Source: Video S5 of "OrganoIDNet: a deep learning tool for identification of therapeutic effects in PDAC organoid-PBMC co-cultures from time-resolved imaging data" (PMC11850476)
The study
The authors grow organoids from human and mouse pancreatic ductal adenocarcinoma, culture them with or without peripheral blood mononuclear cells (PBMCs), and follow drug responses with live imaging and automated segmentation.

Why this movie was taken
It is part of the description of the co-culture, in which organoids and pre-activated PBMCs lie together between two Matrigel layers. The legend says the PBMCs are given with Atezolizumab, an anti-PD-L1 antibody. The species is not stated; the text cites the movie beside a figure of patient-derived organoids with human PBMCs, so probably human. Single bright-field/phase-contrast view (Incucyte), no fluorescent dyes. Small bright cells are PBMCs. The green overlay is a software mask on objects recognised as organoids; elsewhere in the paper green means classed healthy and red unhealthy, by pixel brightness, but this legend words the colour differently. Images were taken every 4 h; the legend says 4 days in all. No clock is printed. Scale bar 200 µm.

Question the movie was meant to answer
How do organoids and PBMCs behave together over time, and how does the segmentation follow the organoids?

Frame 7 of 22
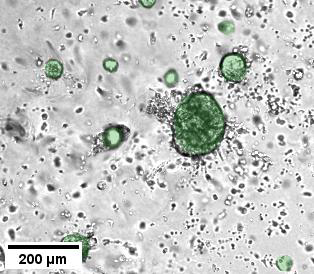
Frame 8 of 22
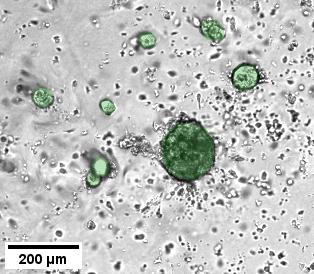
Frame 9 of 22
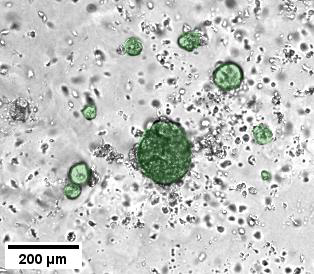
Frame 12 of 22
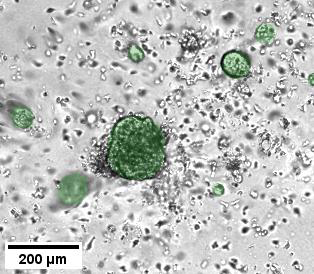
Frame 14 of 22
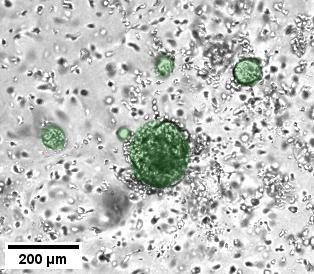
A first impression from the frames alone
The organoid's movement turns toward its PBMC tongue, as if the tongue were a tether. After the first move, the relative motion changes direction. The doublet, the organoid on that side, two small organoids and the nearest round organoid all shift the same way relative to the large organoid, by about 80-120 µm along the tongue axis over 20 h; the clump on the opposite flank is left behind too. So the large organoid moves toward the side bearing the tongue while the tongue shortens into a mantle. In both episodes it moves toward the side with most PBMCs. Activated leukocytes can generate traction, but whether such a cluster could pull a body this large is a guess. Layer sliding that happens to point this way is a serious alternative.

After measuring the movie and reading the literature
Organoid drifts onto a clump; no tether shown
One large tumour organoid moved about 110-130 µm past its neighbours and onto a clump of presumed immune cells, but most surrounding cells lay on the other side, the clump looked largely detached on the way, and some organoids in cultures without added immune cells move just as far.

The question is whether a tongue of blood immune cells pulled a large pancreatic tumour organoid toward itself. The tests of cause (cutting the tongue, traction beads, matched wells without PBMCs) cannot be run here. The one that can, direction of motion against cell texture over several organoids, came out against the idea: 11 of 28 steps in six organoids go toward more texture. It is a weak test, since texture is only a proxy.

The movement is real, in one organoid. Over frames 8-13 it shifts about 109 µm against the median neighbour, mainly left, and moves tongue-ward by 79-128 µm relative to five of five tracked neighbours. The direction does turn, from up in frames 4-7 to left. The neighbours are not one block: four stay together, the round one goes its own way.

Three parts of the tether reading do not hold. The far clump does not retract: it keeps its place beside the doublet in frames 8-11 while the organoid closes on it, from 171 to 97 µm by frame 12. The clump looks separate at frame 9, where the gap is at background; at frame 10 a thin link may remain. And in frames 8-13 most texture lies behind the organoid, 1.5-2.1 times more, with five of five steps away from it. In the earlier episode, three of three steps went toward it, which favours the first reader.

Cultures without added PBMCs show motion of this size. In Video S4 one organoid moves about 144 µm in five frames from its own trail of shed cells, whose end stays put. In Video S2 one large organoid moves about 130 µm in five frames, though that movie's interval is unstated. Such moves are not typical: 9% of five-frame residuals in S4 and 3% in S2 exceed 109 µm, and S4's largest organoids stayed below 83 µm. S1 and S3 show almost none, so the measurement does not create motion.

The best account, inferred, is ordinary translation in a soft layered gel, self-driven or carried, onto a clump in the way. Pulling and pushing by immune cells are untested and not excluded.

The source paper does not report or plot movement in its text or in Figs 6-12. Whole-organoid migration in Matrigel is known from chicken intestine, and displacement in time-course cultures is a recognised confounder. What remains is a caution: direction of movement in this assay needs PBMC-free controls.

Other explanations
Tether or pull by a PBMC tongue (about 7%). For: motion points at the dense clump; clump and direction turn together (two episodes, 1 organoid); at frame 10 a thin line and above-background texture may still link them. Against: gap at background at frame 9; the clump does not retract; passive collision looks the same; no texture correlation over 6 organoids. A thin or out-of-focus strand anchored in the gel is not excluded. || Push from cells accumulating behind (about 8%). For: 1.5-2.1 times more texture behind in 6 of 6 frames; gap opening to the right clump. Against: could be a wake; motion in frames 4-7 was toward texture (3 of 3 steps); mean cosine over the other organoids is near zero (-0.07); PBMC-free organoids move as far. || Layer sliding or gel deformation alone (inside the best account, perhaps half of it). For: left organoids keep together, neighbours rotate about -9° and stretch 1.06, objects change focus. Against as a full account: S4's organoid moves past locally fixed debris. || Stage drift or tracking artefact (<3%): cancels in relative coordinates; S1 and S3 give 90th percentiles of only 20 and 43 µm.

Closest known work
Nearest: PMC6514079 (opened), chicken intestinal organoids in Matrigel: about 1 in 10 migrates at 10-20 µm/h, mean 292 µm (144-458) in 24 h; many rotate and fuse. Same: whole-organoid movement. Differs: no immune cells, other species and tissue, faster than our about 5-7 µm/h. What is left as new is only that 1 PDAC organoid in a PBMC co-culture moves so, plus 1 each in S2 and S4. PMC12859480 (opened): frequent spheroid displacement in time-course imaging from matrix shift, rotation and local movement; collagen, intervals of a day or more. PMC7669268 (passages): T cells swarm to tumouroids; no pulling of the mass in the passages read. PMC13563877 (passages): same algorithm and sandwich with CAR T cells; no displacement reported in the passages read. PMC12889812 (abstract only): neutrophils push on epithelial neighbours in zebrafish, single-cell scale.

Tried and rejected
Automatic linking in the main movie broke on large frame jumps and few organoids, so key positions came from segmentation checked by hand. A first S1/S3 run crashed; rerun without the main movie. Two S4/S2 residual runs with different segmentation differ: 19% over 100 µm in S4 and 9% in S2, against 9% and 3% over 109 µm; the stricter one is quoted. Similarity fits on 4-5 neighbours are ill-conditioned and used only as support. Texture is a proxy, not a PBMC count: it showed the tongue as a local peak at frames 9-11 but hardly at frame 8, and its two versions disagree for step 5-6. S2 after frame 9 was not used because the organoid merges. Queries on immune clusters dragging organoids found no such paper, but the search covers titles and abstracts only.

